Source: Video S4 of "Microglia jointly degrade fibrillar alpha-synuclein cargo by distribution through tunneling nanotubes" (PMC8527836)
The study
The authors give α-synuclein fibrils to microglia in culture, in brain slices and in living mice, and test how the cells handle this material and how it affects them.

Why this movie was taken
It is part of the in vivo imaging. Fluorescent α-synuclein (ATTO550) was injected into the cortex of 7-month-old male Cx3cr1-GFP mice, a cranial window was placed, and after a short recovery the anaesthetised mouse was imaged by 2-photon microscopy. Green: GFP in microglia. Red: α-synuclein; yellow is where green and red overlap. Single panel. The methods give one image every 30 s for time-lapse recordings, and z-stacks at 0.3 µm per pixel with 0.5 µm z-spacing; whether each movie frame is one time point, and the scale of this crop, are not stated. No clock or scale bar is visible in the frames supplied.

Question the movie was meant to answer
How do the processes of a microglial cell containing α-synuclein behave over time, and does the position of the α-synuclein change?

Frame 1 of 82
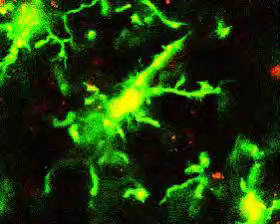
Microglia, the resident phagocytes of the brain, are shown here in living cortex, with GFP filling their cytoplasm and revealing even thin processes. Microglia normally keep the soma in place while actin-driven processes extend, retract and touch neurons, vessels and each other. They also engulf protein aggregates and pass them to lysosomes; in culture, microglia clear α-synuclein fibrils with a half-life of about 6 h, whereas neurons keep truncated remnants for days [PMC12758206]. The movie tests whether a loaded cell keeps surveying, and whether its cargo stays put or travels.

The central microglion is probably already loaded: α-synuclein signal overlaps GFP most strongly in the soma, with a chain of brighter spots along the thick process. The weaker overlap in finer branches rises with GFP brightness in the same way across the field, as bleed-through would, so it is poor evidence for cargo. At least two neighbours show overlap in the soma. Some α-synuclein deposits lie apart from any visible GFP, while one coincides with the tip of a short process beside the soma, as contact or early capture would.

The cell remains branched rather than rounded. Its thick process tapers toward a neighbouring process tip, without clear contact, and a broad, sheet-like extension spreads from the opposite side of the soma. Below it, processes curve around a GFP-free space, possibly a neuronal soma or vessel. One frame cannot show which parts are moving.

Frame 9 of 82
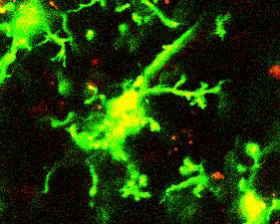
The loaded microglion remodels on both sides of its soma, and some of its cargo may shift with the cytoplasm. On its long side process a short downward spur appears early, then lengthens and forks near the tip, as actin-driven branch growth would produce. The thick process also creeps outward, its tip still not joined to the neighbour's, while its base pinches near the end.

The largest change comes in the last three frames, when the sheet beside the soma thickens rapidly, its front spreading outward as an arc, and a lobed tuft below becomes nearly continuous with it. The upper neighbour, the lower neighbour's soma and the processes curving around the GFP-free space hardly change, and free deposits keep their brightness, so a general shift of focus is unlikely; a fast local extension or ruffle fits better. One branch of the lower neighbour reshapes at the same time.

Strong α-synuclein overlap spreads into the new sheet as discrete patches, its area there growing about fivefold within three frames. This could be cargo carried in with the cytoplasm, but GFP is too bright there to exclude bleed-through from a thicker cell layer.

The larger free deposits stay in place. The deposit at the short process tip remains covered by GFP, without being drawn inward.

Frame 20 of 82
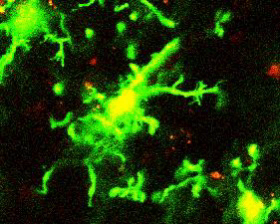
The loaded microglion pulls back on two fronts and then starts to regrow. The overlap-rich sheet spreads for about two more frames, standing apart from the soma across a narrow gap, then shrinks to a few blobs that draw in or fade until little is left. As it empties, the sheet opens into a lacy network of thin strands and the tuft separates and rebranches. An outward surge followed by withdrawal explains this best, so strong α-synuclein signal outside the soma was temporary here; whether intact cargo travelled out and back is unproven, because GFP is too bright there to exclude bleed-through.

Meanwhile the thick process loses its tapered tip within about two frames, stays short for several more, and is lengthening again by the end, with a short bud at its base. A bright α-synuclein patch partway along it keeps its place, just behind the shortened tip, so withdrawal of the tip did not sweep this cargo inward.

On the side process the forked spur thins and shortens while the main shaft holds its length, suggesting local actin turnover. Beside the sheet, a knobbed process curls into a loop, then opens into a thicker hook. The short process slides off the deposit it had covered, leaving the deposit behind, so that contact did not become uptake.

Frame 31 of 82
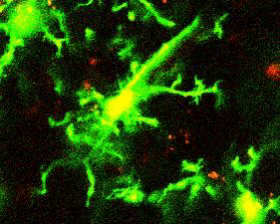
The loaded microglion keeps regrowing its thick process. The tip lengthens steadily over the first two thirds of the interval, passes its earlier maximum reach, then slows, ending tapered and close to a small neighbouring process without joining it. The soma and the nearby free α-synuclein deposits hold position, so whole-tissue movement doesn't explain the advance, although part of the process could have tilted into focus. Such growth probably depends on actin assembly at the tip, perhaps in ordinary surveillance or toward a local cue; no target is visible.

The cargo does not obviously follow. α-Synuclein overlap stays strongest in the soma and along the shaft, and the patch partway out stays fixed while the new tip beyond it remains mostly GFP alone.

Remodelling is local: the hooked process beside the soma straightens, the side process keeps its length while its spurs reshape, and the sheet thins further. The short process withdraws completely from the deposit it once covered, which remains free. The separate tuft compacts. A neighbour's two tips meet in a nearly closed ring that soon opens into a cup, with no visible α-synuclein capture.

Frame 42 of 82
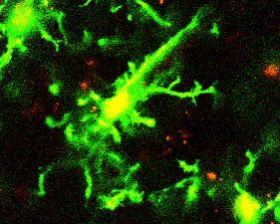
The loaded microglion shifts from extending its thick process to holding it: the tip stops advancing, while short side buds near the base become more distinct. Elsewhere, local outgrowth continues. Between the thinning sheet and the separate tuft, a small GFP knob appears, turns into a forked sprig and then elongates until it nearly meets the tuft. That stepwise course fits a growing branch tip, although its parent cell is unclear.

The new strands partly border a faint α-synuclein patch without overlapping it, so this could be contact or chance, and the patch could also be autofluorescence from a neuron. In the very last frame the whole field shifts, so several late changes are uncertain: the tuft's abrupt spread, a new process segment near the upper neighbour, a faint continuation beyond the thick process's tip, and much of the lengthening of a finger beneath the soma.

The neighbour's cup did not last: one arm withdraws, leaving a single tip and, briefly, a small detached dot. α-Synuclein still concentrates in the soma and shaft, and the brighter free deposits stay put. The deposit uncovered earlier now stands clear of the short process, with no transport or capture visible.

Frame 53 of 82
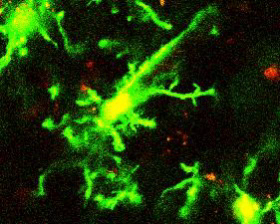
The loaded microglion appears to resume growth of its thick process: the faint continuation beyond its tip fills in gradually, then late in the interval becomes a distinct bend that passes the small neighbouring process rather than joining it. Another small whole-field shift occurs about two thirds through, so part of the apparent advance may be a change of focus. The new end is mostly GFP alone, while α-synuclein overlap stays in the soma and shaft, where the patch partway out still hasn't moved.

Nearer the soma, the finger lengthens and swells into a blunt knob, and fine filopodia-like projections appear on the adjacent process. The forked sprig first thickens, then thins to a thread, so its approach to the tuft did not become a lasting connection. New strands rearrange around the faint α-synuclein patch without clearly enclosing it, and at the end one of them becomes linked to the straight process beside the GFP-free space.

The short process on the other side of the soma grows back and meets again the free α-synuclein deposit it had covered at the start. The renewed meeting may be contact, but the deposit stays put, with no visible uptake. The lower neighbour also extends a knobbed process downward, away from the deposit beside it.

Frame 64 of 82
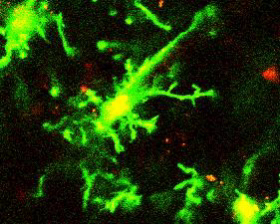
The loaded microglion shifts its thick process from lengthening to reshaping its end: the tip advances little, while its end broadens and a second, dimmer knob becomes distinct just beyond it. Both are mostly GFP alone. The knob may be the swollen tip of a bent process or a separate structure from another depth; no target is visible.

Near the soma, a filopodium-like thread on the process beside the finger lengthens first, then thickens late into a short branch, as if a probing actin protrusion were being stabilised and filled with cytoplasm. The parent process then flares into a fork, while the finger loses its swollen end and tapers. The strand above the tuft briefly curves past the faint α-synuclein patch and nearly joins the tuft, then fades, by withdrawal or loss of focus.

The lower neighbour withdraws its slender side branch. The free deposit meeting the short process remains beside it without entering, so prolonged apposition hasn't led to visible uptake. α-Synuclein overlap still centres on the soma and shaft: the outer patch stays fixed, and a second patch nearer the soma becomes brighter and more distinct with little net displacement.

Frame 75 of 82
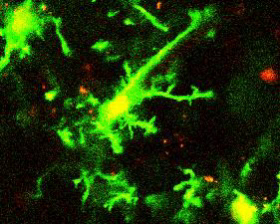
The loaded microglion keeps redistributing cytoplasm among its branches, and its second bout of apposition to a free α-synuclein deposit ends like the first, without visible uptake: the short process shrinks back and dims, while the deposit stays where it was. Withdrawal is likely, though part of the process may have left focus.

Beneath the soma, the finger thickens steadily into a blunt club, while the nearby branch that had just thickened slims back to a thread, so its stabilisation was brief. The thick process no longer advances; its end flares beside the separate, dimmer knob. On the other side, a slender process fades as a knob nearby enlarges. Another knob farther out turns and widens beside a small α-synuclein spot that has brightened, without covering it.

The clearest new outgrowth is on the straight process beside the tuft, where a small bump lengthens into a knob-tipped side branch. The faint α-synuclein patch sharpens late against the tuft's upper strand, without clear entry. In the loaded cell, overlap remains centred on soma and shaft, but the inner shaft patch slides a short way toward the soma while the outer one holds. That could be short-range transport, although bright GFP and changing process thickness make it uncertain.

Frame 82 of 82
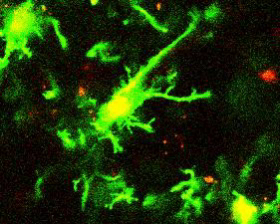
The loaded microglion ends the movie slimming its branches rather than extending them. The thick process narrows and its flared end dims, while the blunt finger beneath the soma thins to a small forked tip and the branch beside it slims. Cytoplasm draining back would explain this, but several processes thin together, so a slight focus drift probably contributes. The dimmer knob beyond the thick process brightens and stands clearly apart, so it may belong to another process.

Growth continues elsewhere: a fragment beside the thick process puts out a knob, then becomes linked to the strand below it, forming a hook. The lower neighbour's side branch lengthens slightly.

α-Synuclein overlap stays centred on soma and shaft; it brightens early at the base of the thick process, which could be cargo shifting inside the soma or a change of focus. Bright free deposits remain in place. Over the whole movie, then, processes remodel repeatedly, with one brief spread of strong overlap into the sheet and small shifts along the shaft, but no visible long-range delivery and no uptake of a deposit. Transport of small vesicles, or handover through thin connections, could still escape detection.

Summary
Microglia survey cortex by extending and retracting processes, which in other work depends on actin, while the soma stays put. They also engulf aggregates. Here the central microglion, already overlapping α-synuclein at frame 1, remodelled throughout. If frames are 30 s apart, which is unconfirmed, the movie spans about 40 min.

Its thick process crept outward, collapsed within about two frames (9 to 11), stayed short until about frame 17, and regrew past its earlier reach by about frame 25, slowing by frame 31. If this crop keeps 0.3 µm per pixel, the regrowth ran at about 1.5 µm per min, close to published 1.2–1.6 µm per min for damage-directed processes [PMC6513965]. Its end later bent, broadened and thinned. The side process kept its shaft while its spurs changed. The sheet below the soma surged outward in frames 7 to 11, opened into strands by frame 20 and had largely gone by frame 64. Short processes beneath the soma grew, forked and slimmed.

Whole-field jumps at frames 41–42 and 49–50 make changes there unreliable; the sheet's surge came without such a jump. The soma's slow displacement matches that of free deposits, so it is field drift, not migration. The bright free deposits persisted without visible uptake.

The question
The movie answers this partly. The processes clearly remain motile, locally extending, retracting and branching: compare the thick process in frames 9, 11, 20 and 31, and the branches below the soma in frames 53, 64 and 82.

The main α-synuclein signal keeps its place in the soma. It was not wholly fixed: strong overlap spread into the sheet in frames 7 to 11 and was nearly gone from it by frame 20. In the thick process, an outer patch stayed at one point in all frames, dimming somewhat, while an inner patch slid a short way toward the soma between about frames 63 and 73. I saw no clear long-range transport. The area of strong overlap in the soma shrank by roughly 30% by frame 75, then partly recovered, while the lower neighbour's stayed steady; degradation, redistribution and focus drift cannot be separated. Weak overlap in branches follows GFP as bleed-through would. Without an unloaded control cell, the movie cannot show whether motility is normal.

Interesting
First, the sheet and its overlap expanded and withdrew within about 12 frames. Cargo compartments may move bodily with a cytoplasmic surge. The companion in vivo movie, which jumps at the same frames and so is probably from the same recording, shows overlap spreading more lastingly in a cell whose processes gather at one place. Confidence is moderate for the surge and low for cargo movement, because GFP is clipped there. Unclipped separate-channel 3D imaging would test this.

Second, the outer shaft patch held its place while the tip withdrew almost to it and then regrew far beyond (frames 9 to 31), leaving the new end mostly GFP alone. Some cargo may be anchored rather than carried with the tip. Confidence is moderate for the pattern; a lysosomal marker would show what holds it.

Third, one short process overlapped a free deposit at frames 1 to 9, left it bare by about frame 29, met it again from about frame 50 to 67, then withdrew. Repeated contact may not suffice for engulfment, perhaps because the cell is already loaded or the deposit is too large or poorly recognised. Confidence is low, since contact is seen only in projection. Longer z-stacks comparing loaded and unloaded microglia would help.

Fourth, the side shaft persists while its spurs turn over, suggesting a stable core with dynamic actin protrusions. Microtubules support long microglial branches in zebrafish [PMC9674339]. Confidence is low for the mechanism; cytoskeletal reporters could test it.

